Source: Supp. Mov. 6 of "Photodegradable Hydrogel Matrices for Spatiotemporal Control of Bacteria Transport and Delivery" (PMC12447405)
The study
The authors fill a microfluidic channel with a light-degradable PEG hydrogel, set up a nutrient gradient along it, degrade chosen areas with patterned 365 nm light, and film Bacillus subtilis in the channel.

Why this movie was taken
It is one of three delivery tests differing in the light dose given to the middle region; here 4.2 mJ/mm², the lowest of the three (partly degraded gel, 220 × 101 µm). The outlined regions at both ends received 168 mJ/mm² (fully degraded, liquid): one lies next to the nutrient-poor sink well where cells were loaded, the other is the "delivery" region (110 × 101 µm). The wells are not labelled in the frames. Surrounding gel was not exposed. Green: B. subtilis expressing GFP. Red: 1 µm polystyrene beads, a non-motile control loaded at about 10 beads per cell. Time-lapse fluorescence microscopy, 20× objective; six frames, printed clock 0.5 to 10 h. Scale bar 100 µm.

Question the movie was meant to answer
Where are bacteria and beads found over time relative to the outlined regions, and do any appear in the delivery region?

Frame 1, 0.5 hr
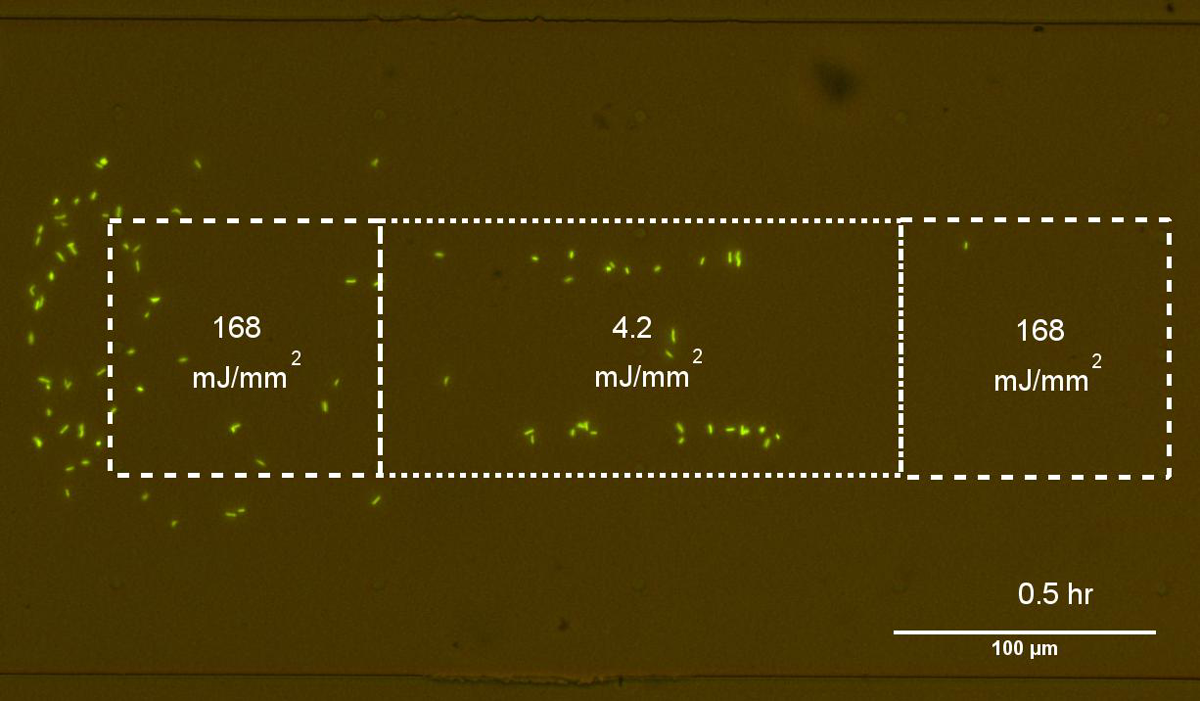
Bacillus subtilis, a rod-shaped bacterium driven by rotating flagella, normally alternates straight runs with tumbles, and chemotaxis lengthens its runs toward attractants. Here the cells meet a PEG network whose mesh, in similar gels, is only 9 to 19 nm (PMC13366588), far too fine for a micrometre-thick cell. Light cuts the network, so the test is whether the low-dose middle is open enough to cross. Beads of similar width show what passive transport alone would achieve.

At 0.5 h, GFP-expressing cells are mostly single rods, densest in and up to 30 µm beyond one end. This is probably already the delivery end: in the study's 42 mJ/mm² test, with the same layout, beads first appear at the opposite end, so loading lies there. Free diffusion would carry a micrometre-sized particle only some 40 µm in this time, so the cells probably swam across, though flow during loading is possible. One rod lies in the loading end and no bead is in view.

Middle cells form two rows about 15 µm inside the long edges, probably against the sides of a softened corridor narrower than the outline. In the study's real-time film, such edge cells sit still while others swim between them through 4.2 mJ/mm² gel; one frame here cannot show motion.

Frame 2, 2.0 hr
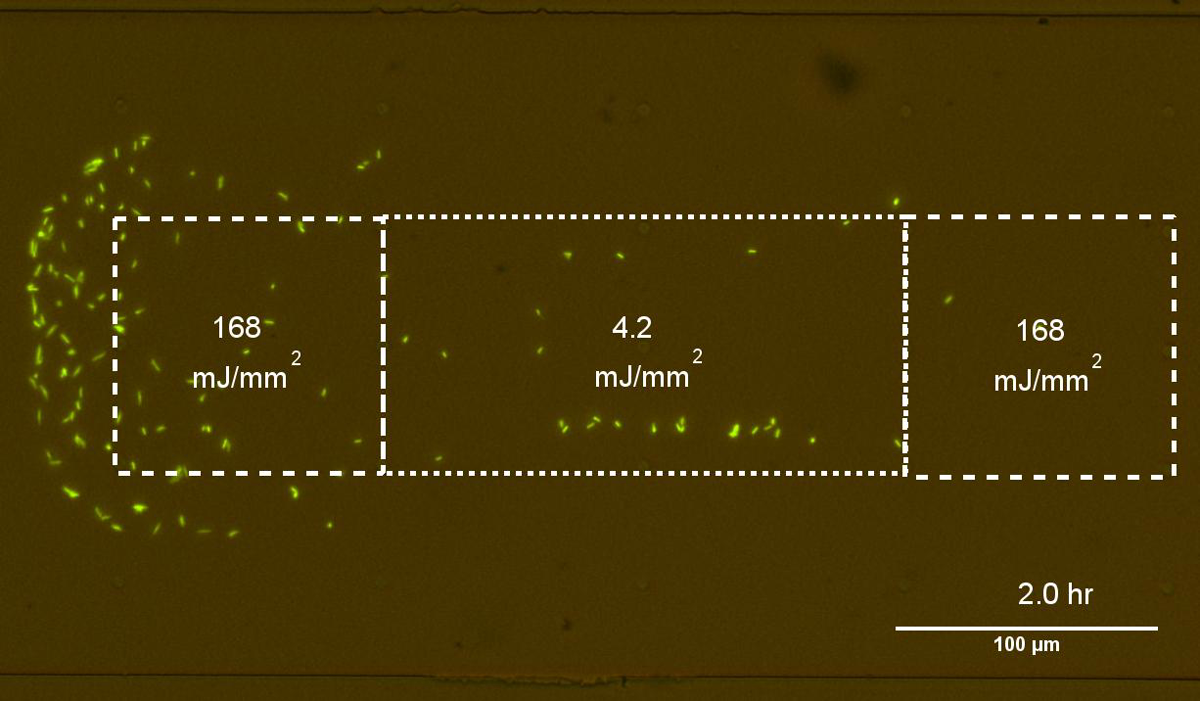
Bacillus subtilis becomes much denser at the crowded, probably delivery, end, with nearly twice as many rods as at 0.5 h, while the loading end still holds only one clear cell. The middle loses too few cells to explain the gain, so division or continued arrival must contribute; side-by-side clusters suggest some division. Continued arrival is compatible with the sparse loading end and middle, because in the study's real-time film cells cross 100 µm of similar gel within roughly ten to twenty seconds, so few would be in transit at any instant.

Many of the new cells line a curved front beyond the outer edge of the outline, at the same 30 µm limit as before. Probably the softened pocket extends past it, through stray light for example, and swimmers collect against the intact gel. No bead is in view, so passive transport has brought none here by now.

In the middle, most of one edge row has gone, so those cells were probably not permanently trapped. The other row persists as a line with mostly new spacing, so at least some of its cells have been replaced or moved.

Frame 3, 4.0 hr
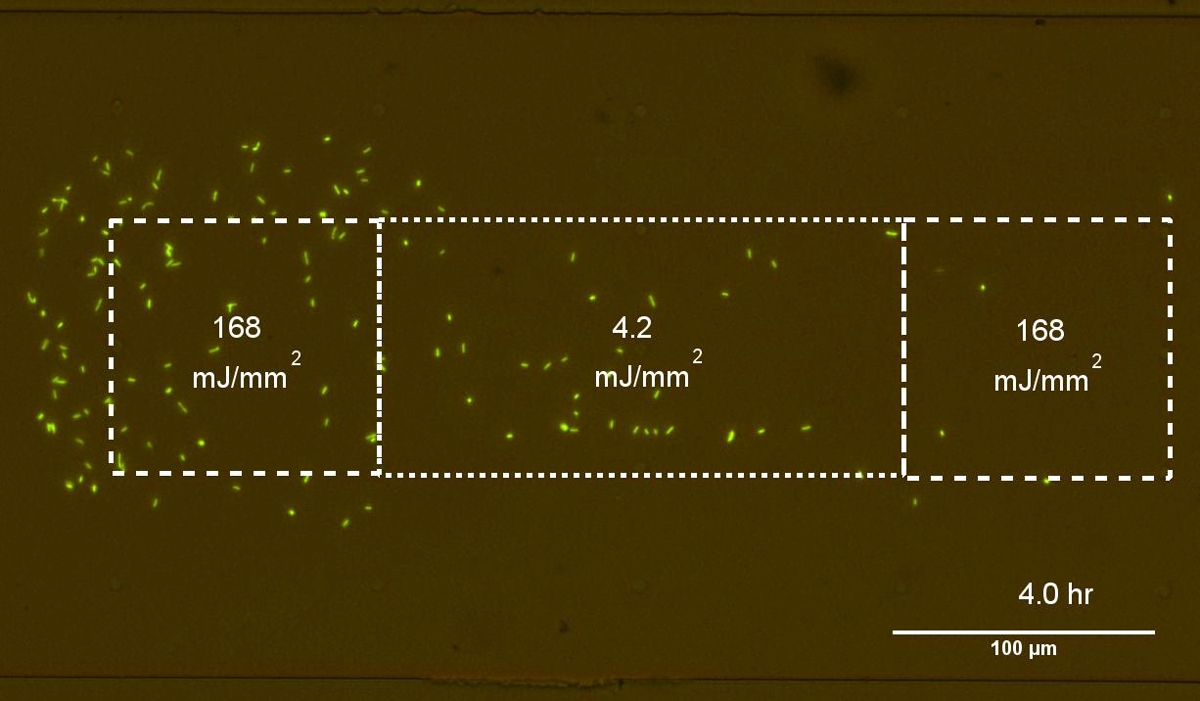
Bacillus subtilis spreads out over this interval more than it multiplies. The delivery pocket holds about as many cells as at 2 h, but the packed curved front has thinned, and rods now lie through more of the outlined area, including its side nearest the middle, and farther along one flank outside it. The middle gains roughly ten cells, many away from the edges, and a few more appear in or around the loading end. The low-dose gel therefore still seems passable, with new arrivals from the well, cells swimming back from the front, or both.

A weaker attractant gradient, perhaps from nutrient consumption or equilibration, could loosen the front; random spreading or detachment could too. The study's real-time film of free swimmers beside intact gel shows such wall crowds shifting within seconds, so one snapshot cannot prove a lasting change. Division may continue, but it is not outpacing losses from view.

The persistent edge row keeps its line while much of its spacing changes; one bright pair holds its place, so some cells turn over while others are held. No bead has entered the view.

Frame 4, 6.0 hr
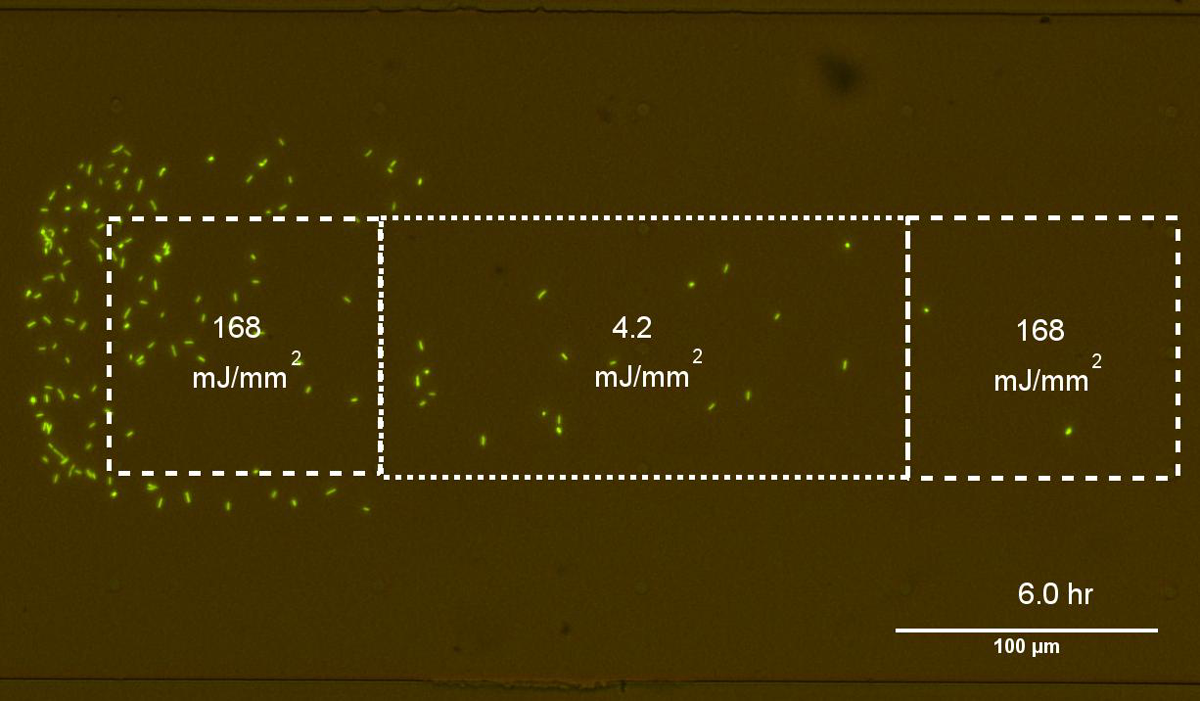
Bacillus subtilis gathers again toward the outer side of the delivery end, which gains perhaps twenty cells while the middle loses about a dozen. Movement out of the middle could therefore account for much of the gain, with fresh arrivals or limited division supplying the rest. Within the outlined pocket most rods now lie in the outer half, and the softened margin beyond fills. This bias argues against a lasting loss of the attractant gradient at 4 h. It fits chemotaxis toward nutrients, though retention against the closed wall could add to it.

The far boundary of the crowd stays about 30 µm beyond the outline, so the unexposed gel still appears to confine the cells. The persistent edge row in the middle has almost gone, leaving one pair near its former place, so most of its cells were not permanently trapped. Two small groups keep their positions since 4 h, probably by adhesion or wedging: one inside the outlined pocket, which has shed some of its cells, and one tight, N-shaped group at the outer margin. The loading end holds only about two cells, and no bead is in view.

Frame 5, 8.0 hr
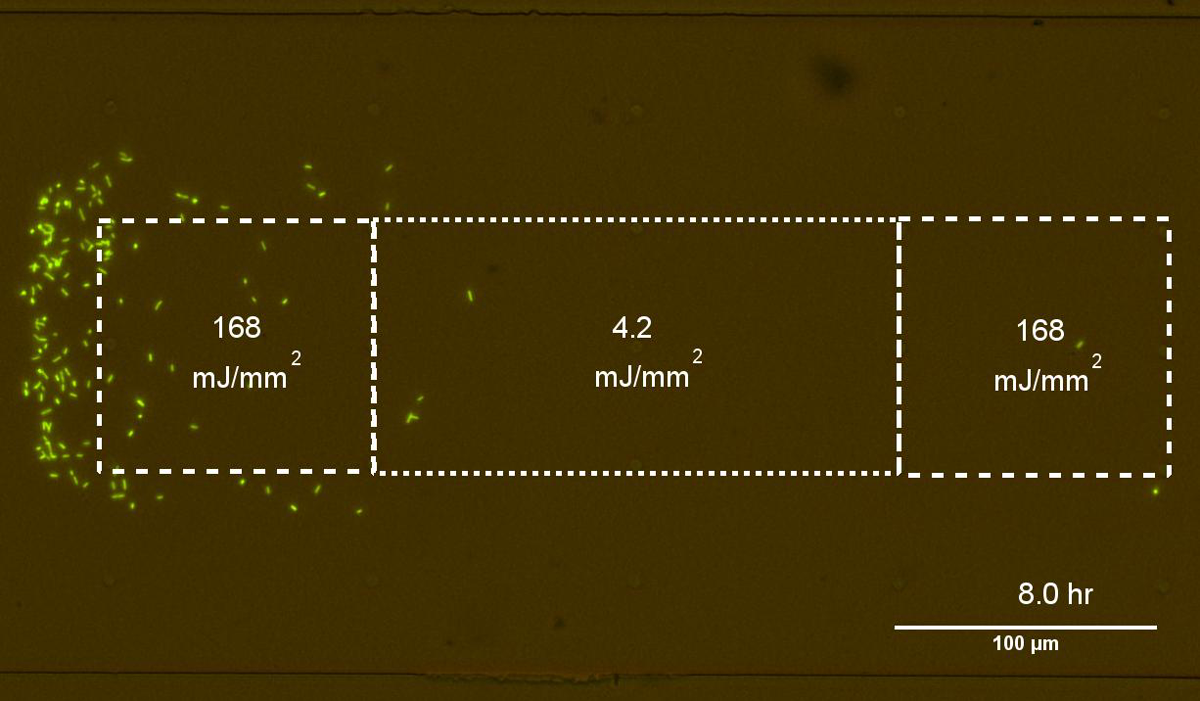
Bacillus subtilis now drains almost completely out of the low-dose gel and packs against the far wall of the delivery pocket. Of roughly twenty rods in the middle at 6 h, only three or four remain, and few have replaced them, so supply from the loading well has probably dwindled. The loading end still holds one or two; cells may also have left that way, out of view. Within the pocket, the outlined area thins and the softened margin beyond it fills into a dense band, with no advance into the unexposed gel.

The crowding toward the far wall supports chemotaxis toward nutrients; random swimming with sticking at the wall remains possible. Transfer from the middle could cover the pocket's modest gain. Well-fed B. subtilis can double in under an hour, so growth here is probably limited, unless departures hide division.

The small cluster inside the outlined pocket that held its place at 6 h has gone, so its attachment was temporary. The N-shaped group in the outer band stays put with the same arrangement, so retention at the wall does hold some cells for hours. No bead is in view.

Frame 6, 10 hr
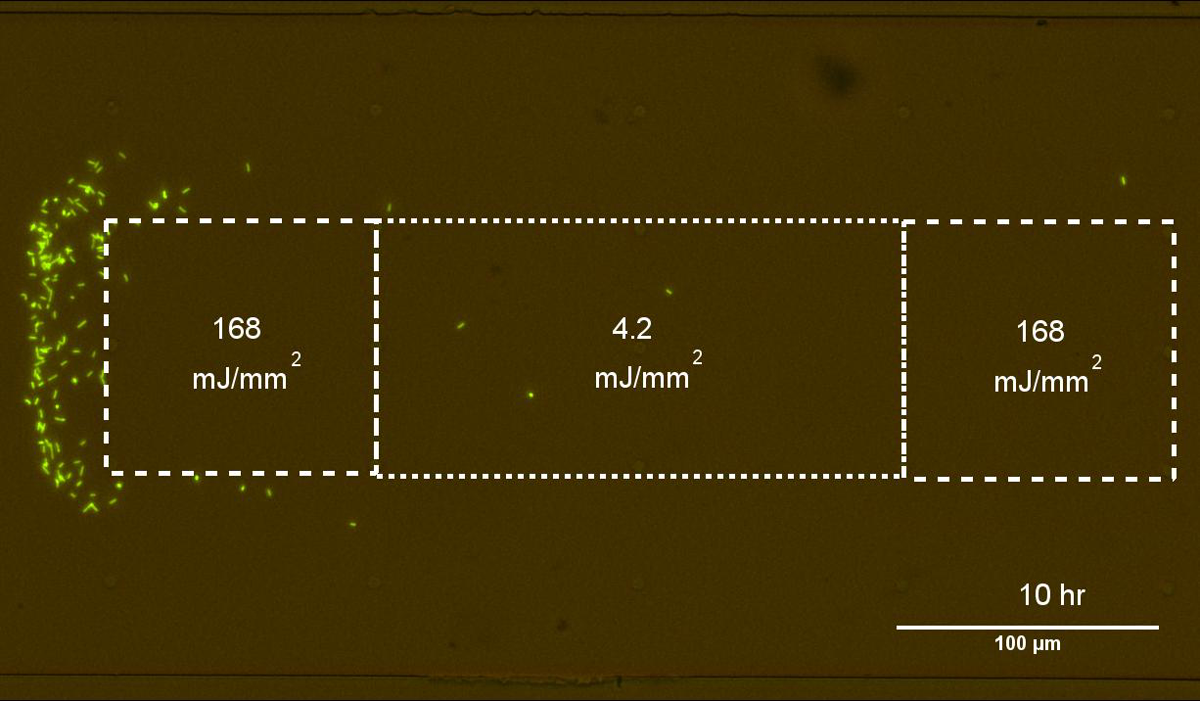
Bacillus subtilis completes its shift to the far wall of the delivery pocket: the outlined area, which held some fifteen to twenty rods at 8 h, is almost empty, the flanks thin, and the band in the softened margin is denser. Total cell signal there does not rise, so this is mostly relocation, with no evident net growth, although packed rods are hard to count. The outer boundary again fails to advance, consistent with unexposed gel blocking the cells.

A lasting attractant gradient probably drives the bias, but retention also contributes: the N-shaped group of rods keeps almost the same arrangement and position it has held since 4 h, so those cells are probably attached or wedged and have not visibly multiplied.

Three rods occupy mostly new positions in the middle, so the low-dose gel probably remains passable, and only one cell lies near the loading end, outside its outline. Bacteria were thus delivered and collected mainly beyond the delivery outline. No bead has appeared anywhere in view, although beads are plainly visible in the 42 mJ/mm² test by 8 h. Passive delivery was therefore not detected, but the middle gel's power to block beads went untested, since none is seen reaching it.

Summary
Bacillus subtilis swims with flagella and biases its runs toward attractants, but intact PEG gel is normally too fine-meshed for it to enter. Light cuts the network and opens routes. By 0.5 h, GFP-expressing cells already occupy the delivery end and the low-dose middle, so much of the crossing probably preceded filming. By 2 h that end holds nearly twice as many cells, many along a curved front some 30 µm beyond the outline, probably the limit of softened gel. At 4 h the front loosens and cells spread back through the pocket. From 6 h they gather outward again. The middle falls from about twenty cells at 6 h to three or four at 8 h, probably as supply from the well dwindles, and by 10 h the outlined pocket is nearly empty beside a dense band. The loading end never holds more than a few cells. Chemotaxis best explains this one-sided shift, with retention at the wall contributing. Frames hours apart cannot show swimming, but the study's real-time film shows cells swimming through gel given the same dose.

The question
Bacteria do appear in the delivery region. The wells are unlabelled, but the crowded end is very probably delivery: in the study's 42 mJ/mm² test, with the same layout, beads first enter from the opposite end, and here the crowd grows against a closed far wall. Bacteria are inside the delivery outline from 0.5 h to 8 h, mostly at that end by 8 h, and almost all beyond the outline, in the softened margin, at 10 h. The middle is occupied until 6 h and nearly empty after; the loading outline holds one to three cells at 0.5 to 8 h and none at 10 h. No bead is seen anywhere in view, though beads are distinct in the 42 mJ/mm² test at 8 and 10 h. So bacteria, and no detectable beads, were delivered. Because no bead is seen even at the loading end, this does not show that the low-dose gel blocks them.

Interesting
First, middle cells form rows about 15 µm inside both long edges at 0.5 h; one row largely persists to 4 h and has dispersed by 6 h. Away from the fully degraded ends, cells keep within these lines, whereas the high-dose pocket spreads 30 µm beyond its outline. Probably a low dose opens a corridor narrower than the pattern and a high dose a wider one. In the real-time stepped-dose film, still cells line the edges likewise, and the lines are closer together at 4.2 than at 12.6 mJ/mm². I am fairly confident of a boundary there; mapping gel stiffness or bead penetration across it would test this.

Second, cells at the delivery end nearly double by 2 h but increase little from 6 to 10 h, while the middle supplies much of the later gain. In the 42 mJ/mm² test the crowd's cell signal keeps rising to 10 h and ends about three times larger. Supply through the gel may limit numbers here, or growth may be limited by nutrients, oxygen or photodegradation products; departures could hide division. I am moderately confident, from single devices; lineage tracking and growth assays in degraded gel would tell.

Third, the outer band keeps its boundary, and one N-shaped group stays in place from 4 to 10 h without visibly multiplying. Some cells may be attaching, perhaps beginning a biofilm, or be wedged in gel; this is tentative. Non-motile and matrix-deficient mutants, a matrix-gene reporter, and removing or reversing the gradient would separate adhesion from chemotaxis.

